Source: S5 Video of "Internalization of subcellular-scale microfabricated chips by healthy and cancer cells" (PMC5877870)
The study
The authors make silicon-based micrometre-scale tags (two stacked aluminium spiral coils encased in silicon oxide, about 1.5 µm thick, in four lateral sizes) as non-working test versions of radio-frequency cell trackers. They add them to cultured cancer and normal cells, without transfection reagent or surface functionalization, and film how cells and tags interact and how the cells fare.

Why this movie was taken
It follows a mouse melanoma cell (B16-F10) carrying a 9 µm × 21 µm tag. Tags were added at about one per five cells, and cells were kept in DMEM at 37°C and 5% CO2. The view is a single panel that looks like transmitted bright field, with no fluorescent marker; the authors used bright field for most long recordings to avoid laser damage. The dark, elongated, ring-like objects appear to be tags. Time interval, total duration and scale bar are not given; the stated tag size is a rough guide to scale, but a tag may be tilted.

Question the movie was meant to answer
How does a cell carrying a tag behave over time, and where is the tag relative to the cell?

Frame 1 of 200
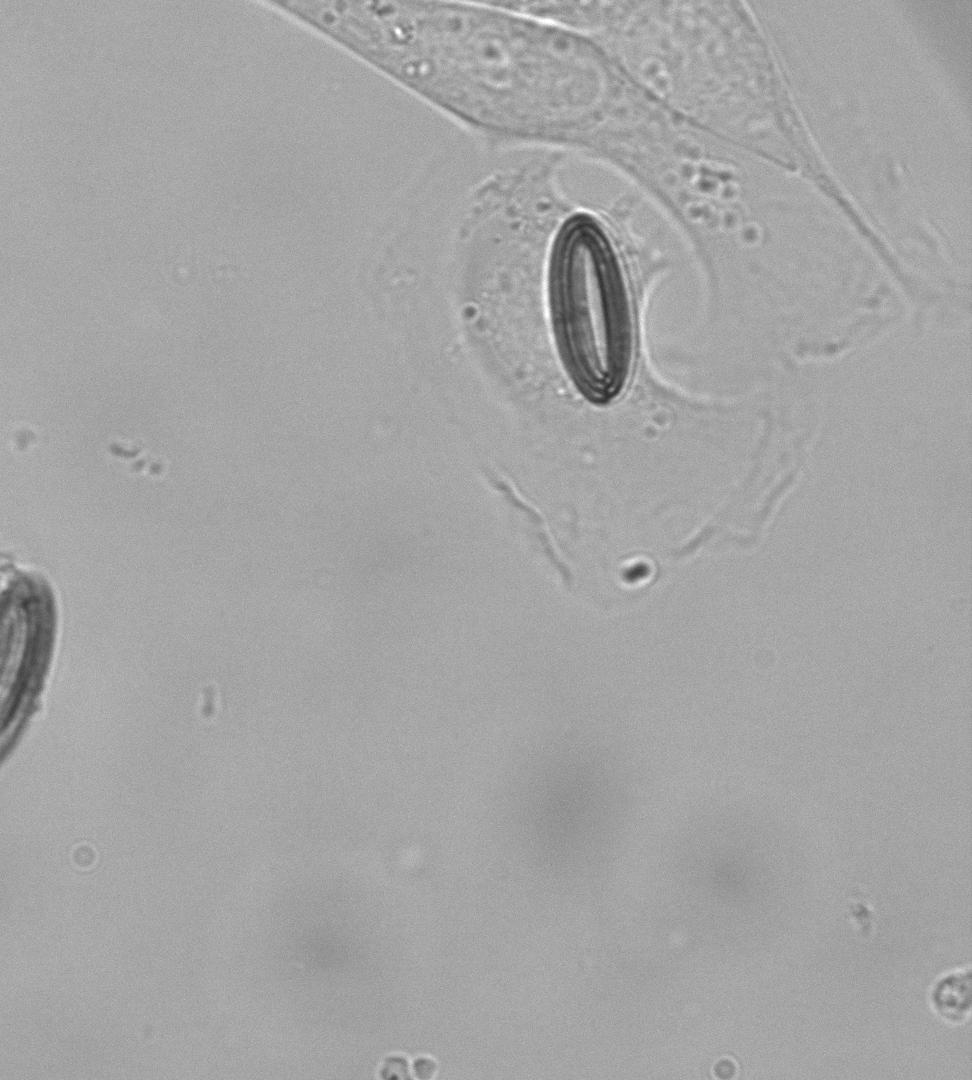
The tag-carrying melanoma cell is flattened on the dish and appears to be in a migratory, spread state, with a broad, thin lamella extending away from its neighbours. Folded ridges along the lamella's margin look like ruffles, where actin polymerisation typically pushes the membrane forward and parts of the edge lift and fold back. In B16 cells generally, such protrusion is coupled to new adhesions at the front and myosin-driven retraction behind. Direction and speed cannot be judged from one frame.

The tag sits over the thicker, granular cell body, where vesicles and probably the nucleus lie, rather than out in the lamella. Its outline matches 9 × 21 µm, so it lies nearly flat and spans much of the cell body. Whether it is inside is unresolved: bright field projects engulfed and surface-bound tags alike. Uptake without transfection reagent would probably require actin-driven engulfment, as in phagocytosis or macropinocytosis.

Elongated neighbours, one with a clear nucleus and nucleoli, adjoin the carrier, and a concave free edge beside the tag separates thin sheets of cytoplasm. A second tag is cut off by the edge of the field, so whether it has a host cannot be judged. The test is whether the tag travels with the cell body as the carrier moves, and whether so large, rigid a cargo hampers it.

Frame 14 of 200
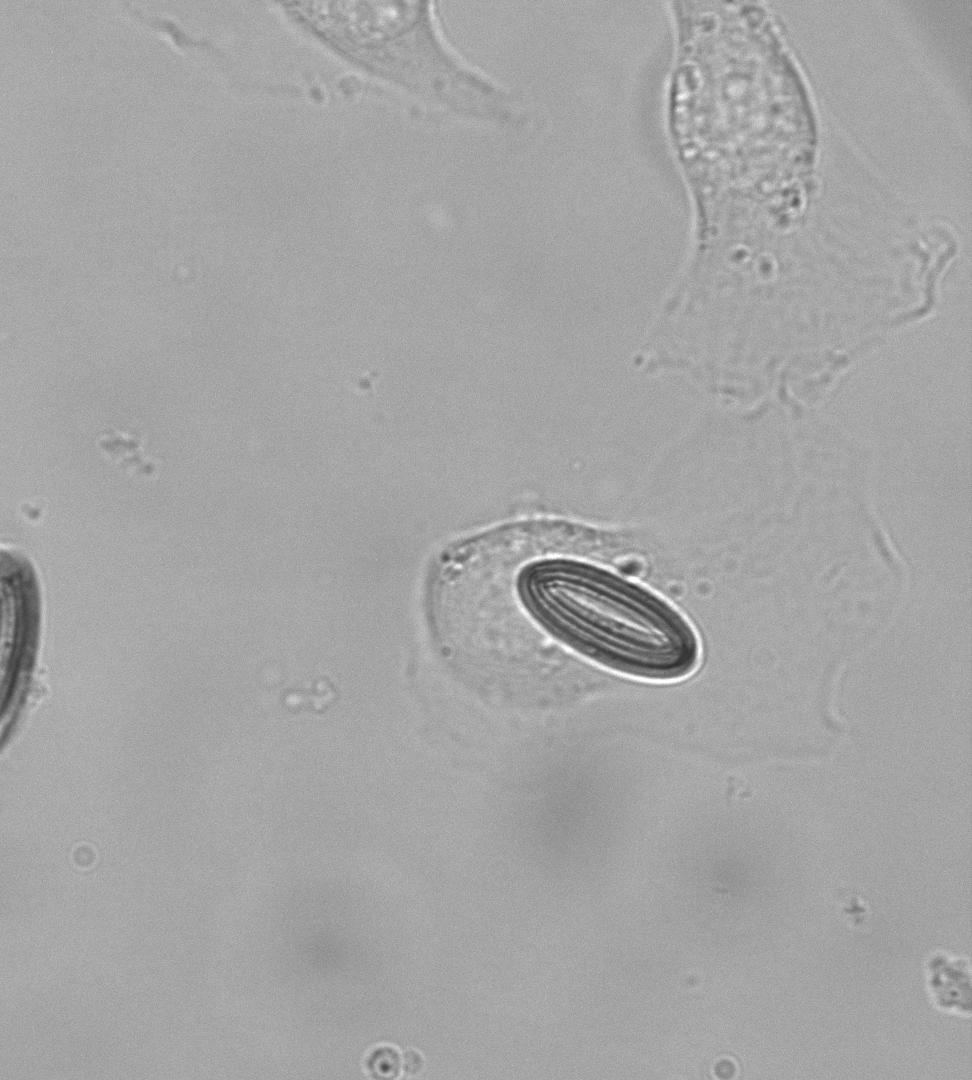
The carrier cell completes a migration step and takes its tag along. The lamella now proves to be the front: its ruffling edge advances, the cell body follows, and the rear stretches into a thin tail toward the neighbours, which then thins to a strand, shortens to a stump and is gone. Probably rear adhesions held until actomyosin tension released them. The neighbours also separate and round or respread, so the free gap widens.

The tag moves about 1.6 of its own lengths, roughly 33 µm, while the cell passes over a particle that stays put on the dish, so flow is unlikely to explain it. The second tag, at the field's edge, shifts only 1–2 µm, but its host, if any, is out of view, so it is a weaker control. The carrier's tag also turns by some 50–60°, mostly during and after tail thinning, as the cell reshapes and its lamella spreads sideways. Refining the earlier note, the probable nucleus lies beside the tag, not under it, with the tag on its lamellar side. Such close coupling fits engulfment but does not exclude firm surface attachment.

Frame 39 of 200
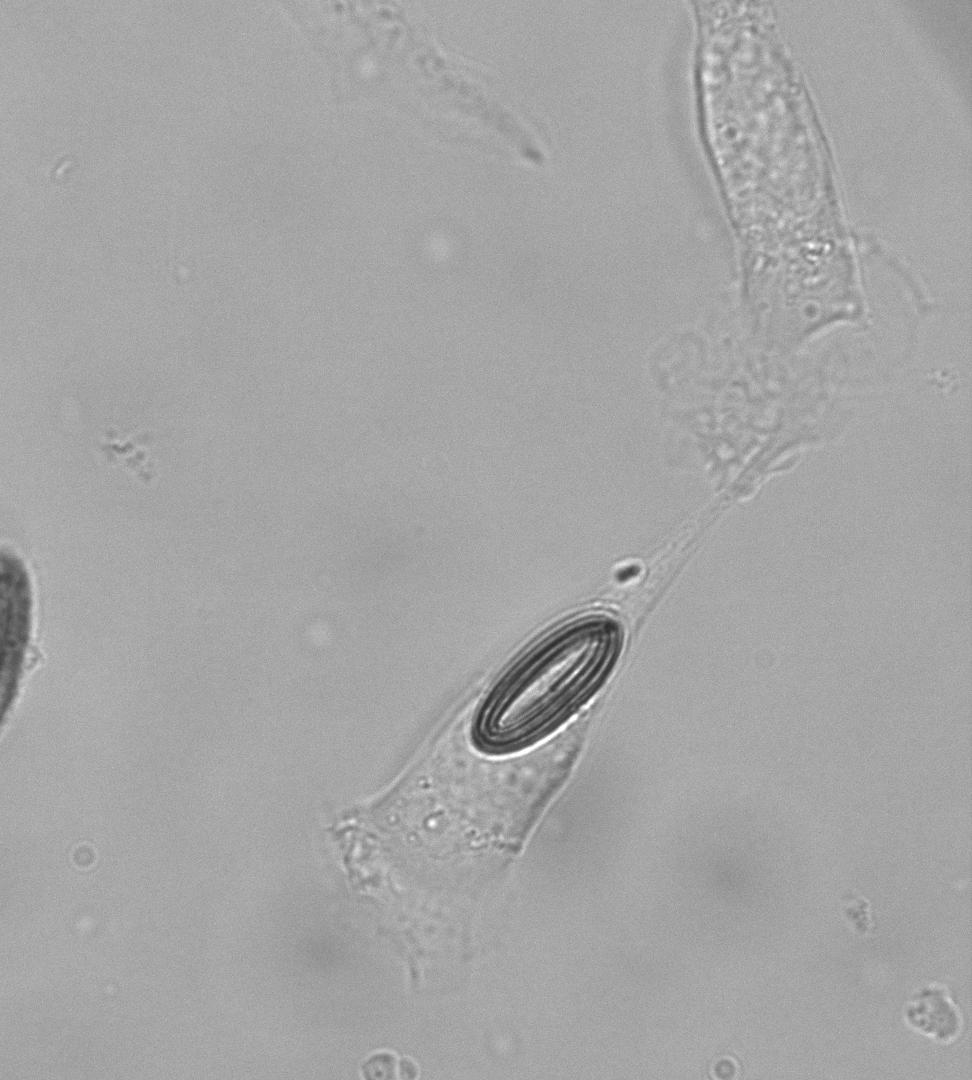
The carrier reverses polarity. Its broad lamella shrinks to a tail while the opposite side of the cell body spreads into a ruffling front, fan-shaped at first and narrower by now. The probable cause is a shift of Rac-driven actin assembly to the new front, with contractility collapsing the old one; contact with the neighbour may have favoured this, but the trigger is unknown. The switch is not wholly stable: after first thinning to a strand, the tail re-expands and ruffles, then thins again toward a ruffled patch against the neighbour, whose owner is unclear.

The tag stays on the same side of the granular cell body, so the reversal itself leaves it at the rear, at the tail base. It turns about 90° quickly as the tail forms, aligning roughly with the stretched cell, then swings back some 20°. Its net travel is only half its length, roughly 10 µm. The cargo does not prevent repolarisation, but whether it slows the cell needs an untagged comparison. Whether it is internal remains unresolved.

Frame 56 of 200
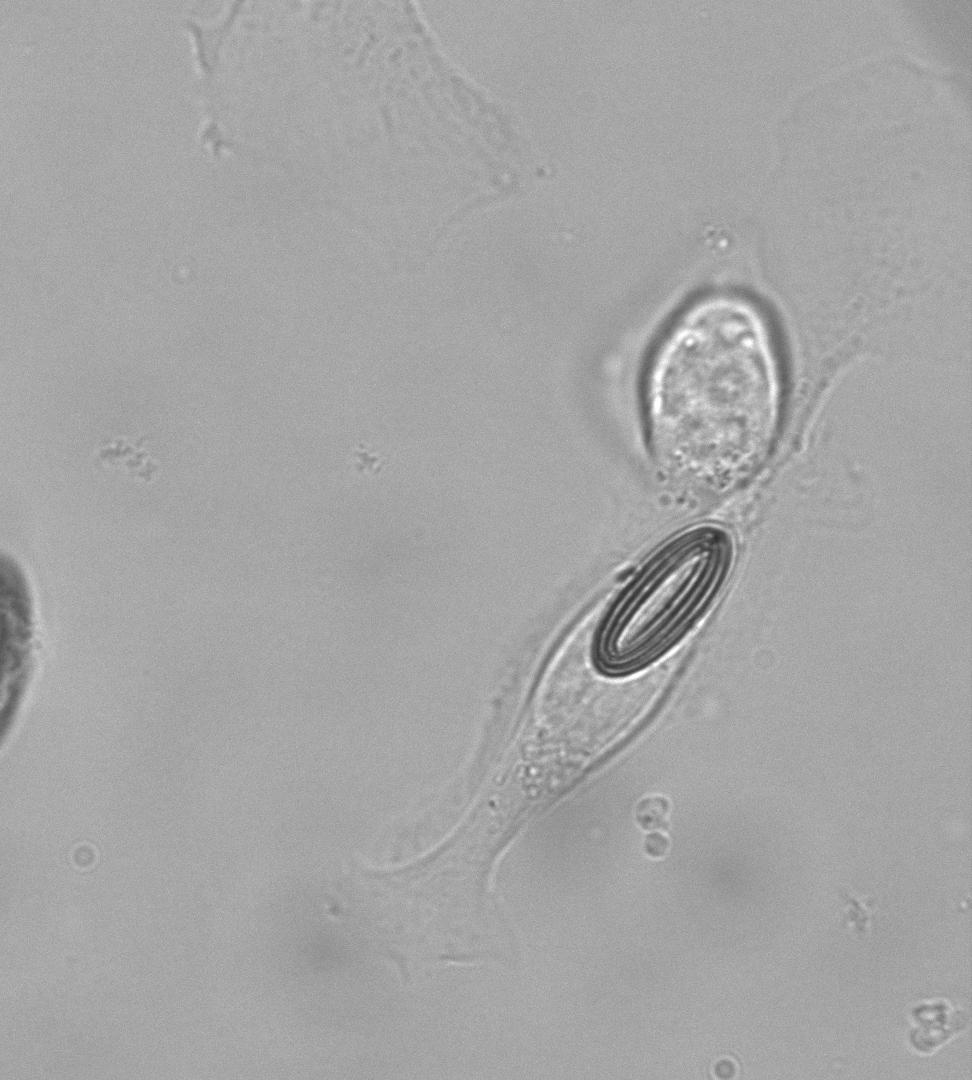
The carrier reverses again: the end that had become its tail re-spreads into a thin sheet toward the neighbour, while the previous front narrows and then collapses quickly to a point. The cell body then moves toward the neighbour. The collapse probably reflects adhesion release and actomyosin contraction; the renewed spreading suggests actin assembly resumed at the old tail. The far end then regrows as a process with a fan-shaped tip, leaving the carrier stretched and bipolar, so neither pole is fully dominant.

The tag first drifts slightly backward, then travels with the body, for a net 0.7 of its length (about 15 µm), passing alongside a stationary particle. It keeps its place on the same side of the granular cell body, so it now leads rather than trails, turning only modestly.

The neighbour loses its long process, shortens and rounds beside the carrier; this may be rear retraction or early mitotic rounding. The sheets overlap, so ownership there is uncertain, and tag internalisation remains unproven.

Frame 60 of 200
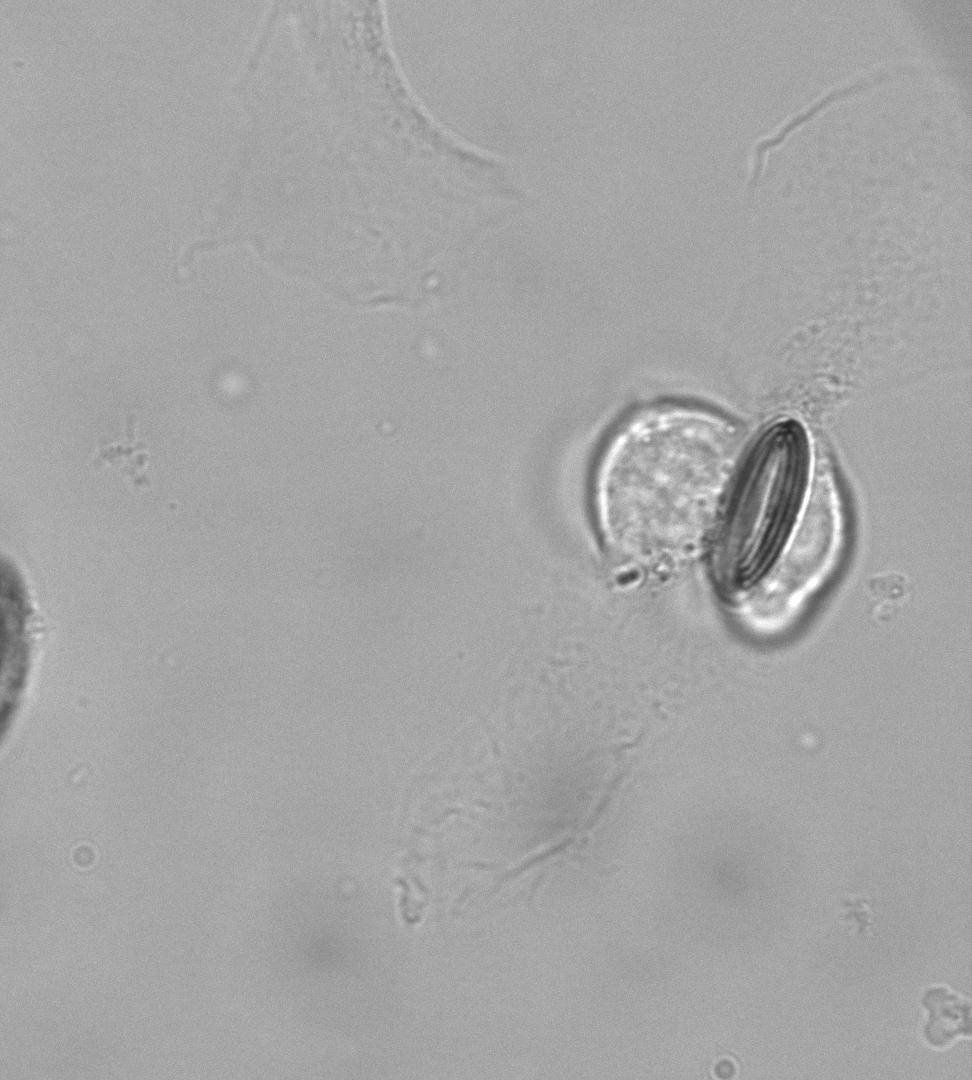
The carrier resolves its bipolar state: the process away from the neighbour loses its fan, narrows to a point, then recoils quickly into a blunt, bright-edged cell body. Adhesion release and actomyosin contraction probably drive this recoil, and the thicker body fits lost spreading. A broad, thin sheet now ruffles on the opposite side, beyond the tag and joined to it by a granular strip, so it is probably the carrier's front; mitotic rounding is less likely.

The tag moves about 0.75 of its length (roughly 16 µm), mostly during the recoil, while a small particle beside it stays put. It turns some 20–25° and finally looks narrower with one blurred side, so it has probably tilted as the body thickened.

The neighbour's body slides past the carrier in the opposite direction. A ruffled sheet persists ahead of it after the carrier withdraws, so the sheet alongside the carrier, and perhaps part of the fan noted earlier, was probably the neighbour's. This favours migration over its mitotic rounding. Internalisation remains unproven.

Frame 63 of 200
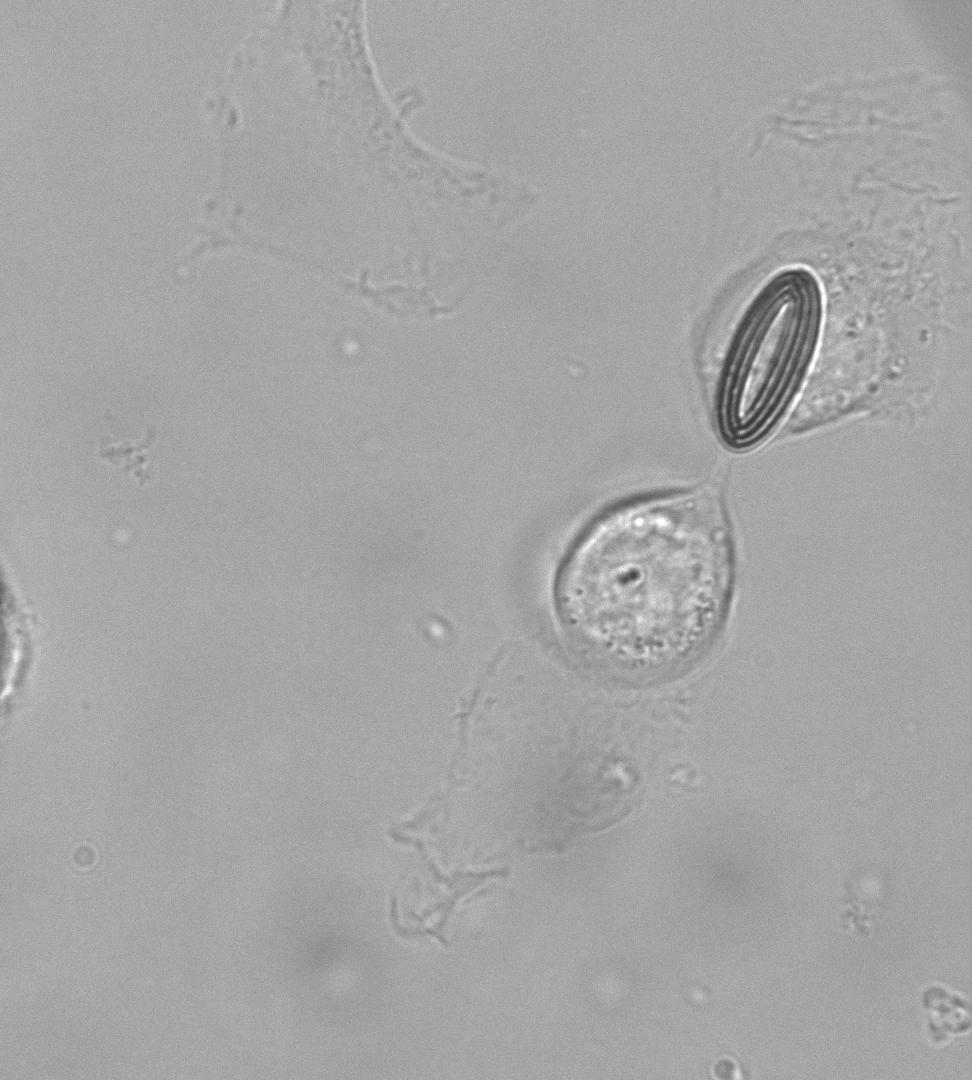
The carrier and its neighbour pull apart, each body moving toward its own ruffling sheet. The carrier's sheet edge changes little overall while its body moves in and flattens, losing the blunt, bright outline; this fits front adhesions holding while actomyosin brings up the rear. It supports migration over mitotic rounding. By the end, both fronts carry folded ruffles.

The tag travels with the carrier about 0.8 of its length (roughly 16 µm) at a fairly steady pace, turning little. It becomes broader and sharp again as the body flattens, supporting the earlier tilt. It now lies at the rear flank, with a thin cytoplasmic rim on one side and granular cytoplasm on the other; this fits engulfment, though a surface-bound tag would look similar.

The neighbour slides over a stationary dark particle and tapers toward a thin strand reaching the tag-bearing rear. The strand is probably a retraction tail or residual cell–cell attachment; it resembles a division bridge, but no cleavage was seen.

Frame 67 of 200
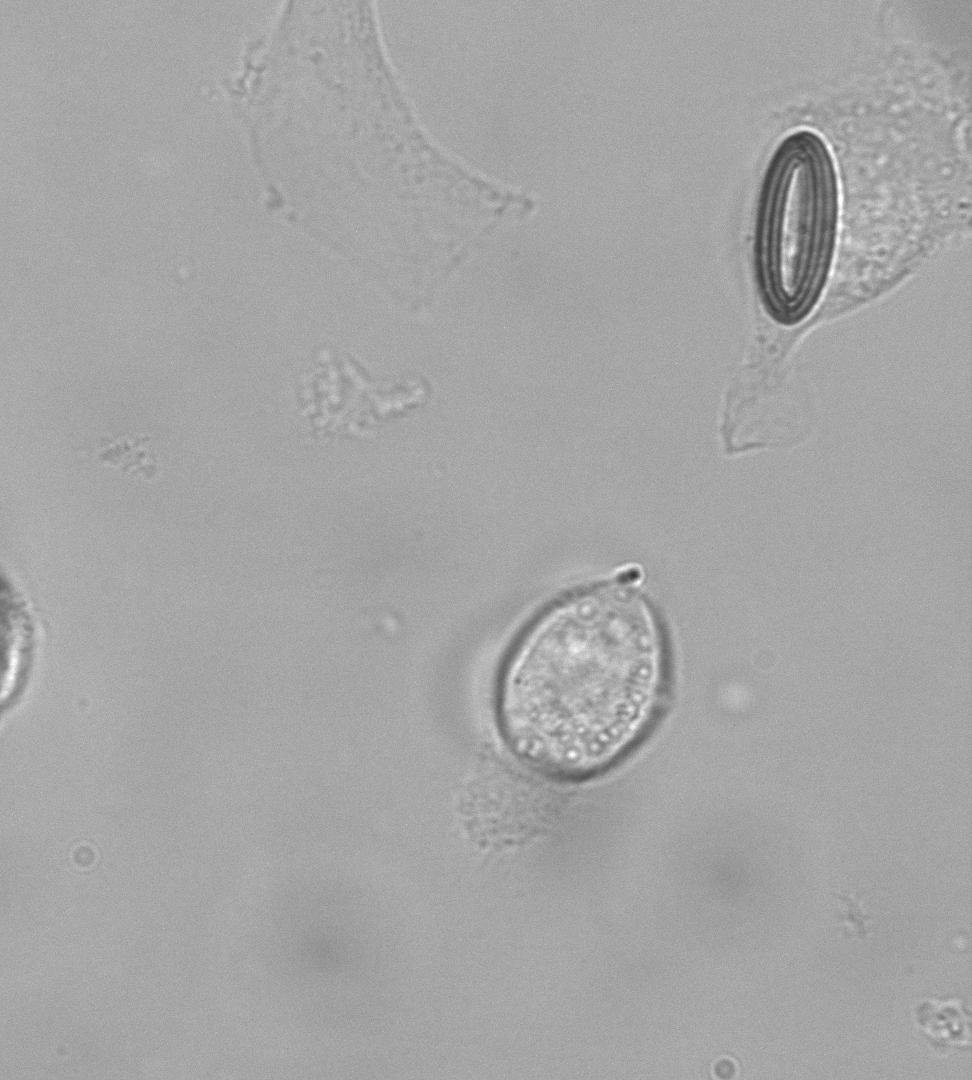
The carrier and neighbour separate completely: the strand between them stretches, thins and snaps, leaving a stub on each cell. It probably bore tension from both cells' traction. During the interval in which it breaks, the tag makes its largest jump and most of its roughly 15–20° turn, as expected if the strand had been restraining the tag-bearing rear.

The carrier continues away with the tag on its flank, for about 0.7 tag lengths in all (roughly 15 µm). Its stub does not retract; it regrows toward the vacated space and broadens into a small ruffled fan. The tip advances before holding while the tag recedes, so new actin-driven protrusion is likely, beyond passive stretching. The carrier can therefore protrude right beside its cargo.

The neighbour's body passes the stationary dark particle but its front sheet shrinks and loses its ruffles, while the body becomes compact and sharp-edged. It is losing spread area, so early mitotic rounding is again possible, though no condensed chromosomes are visible. Internalisation remains unresolved.

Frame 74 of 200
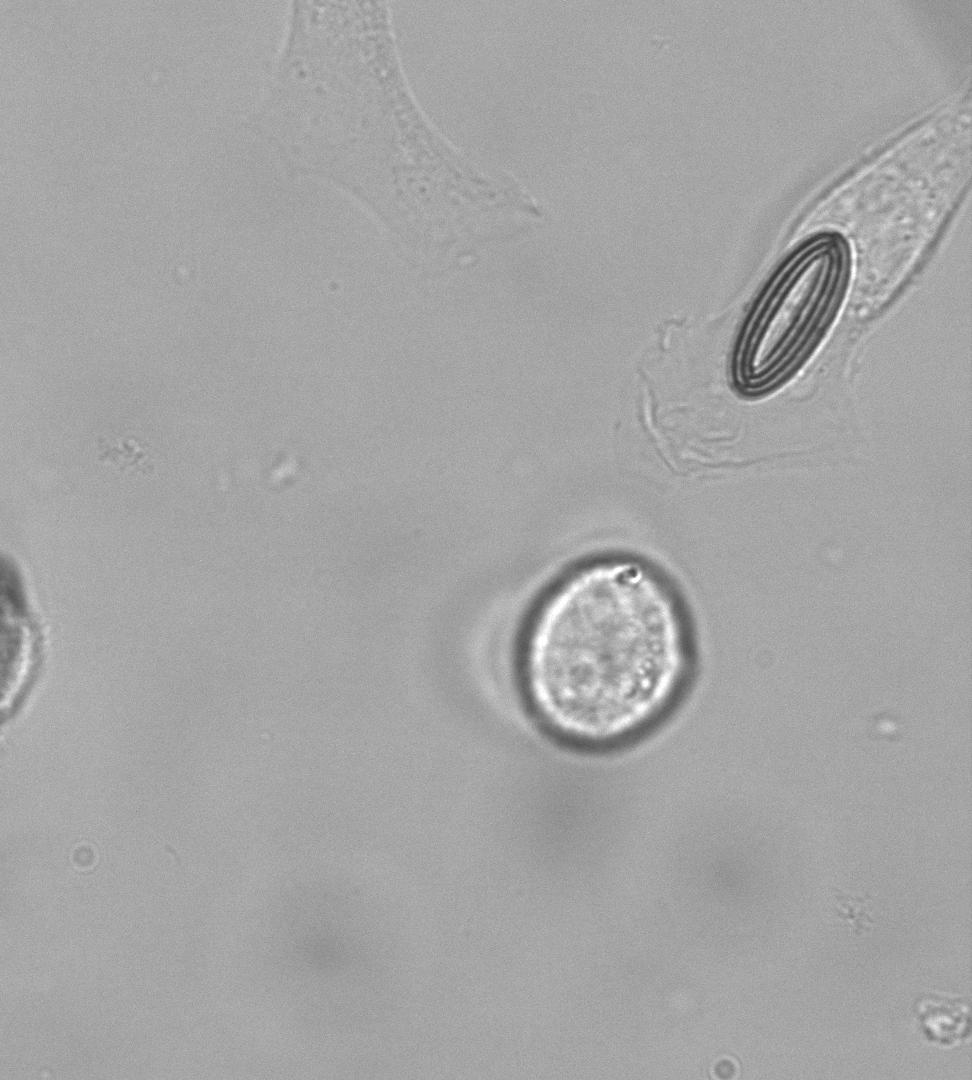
The carrier reverses polarity again, turning the stub left by the broken strand into its new front. Granular cytoplasm enters the stub, which widens into a broad, thin lamella with shifting folded ruffles, so actin assembly now probably dominates here. Meanwhile the cytoplasm beyond the tag narrows to a long, sharp-edged taper and its broad sheet is lost from view. This suggests contraction of the old front, although its far end is out of sight.

The tag first continues slightly away from the neighbour, then reverses and travels about 0.55 of its length (roughly 11 µm) with the carrier. Most of its 25° turn accompanies the narrowing, aligning it with the stretched body. It now sits between the cell body and lamella, so it leads again without preventing protrusion around it. Internalisation remains unproven.

The neighbour loses its remaining sheet and becomes nearly circular with a thick refractive rim, strengthening the case for mitotic rounding. Without visible chromosomes or division, stress-related detachment remains possible.

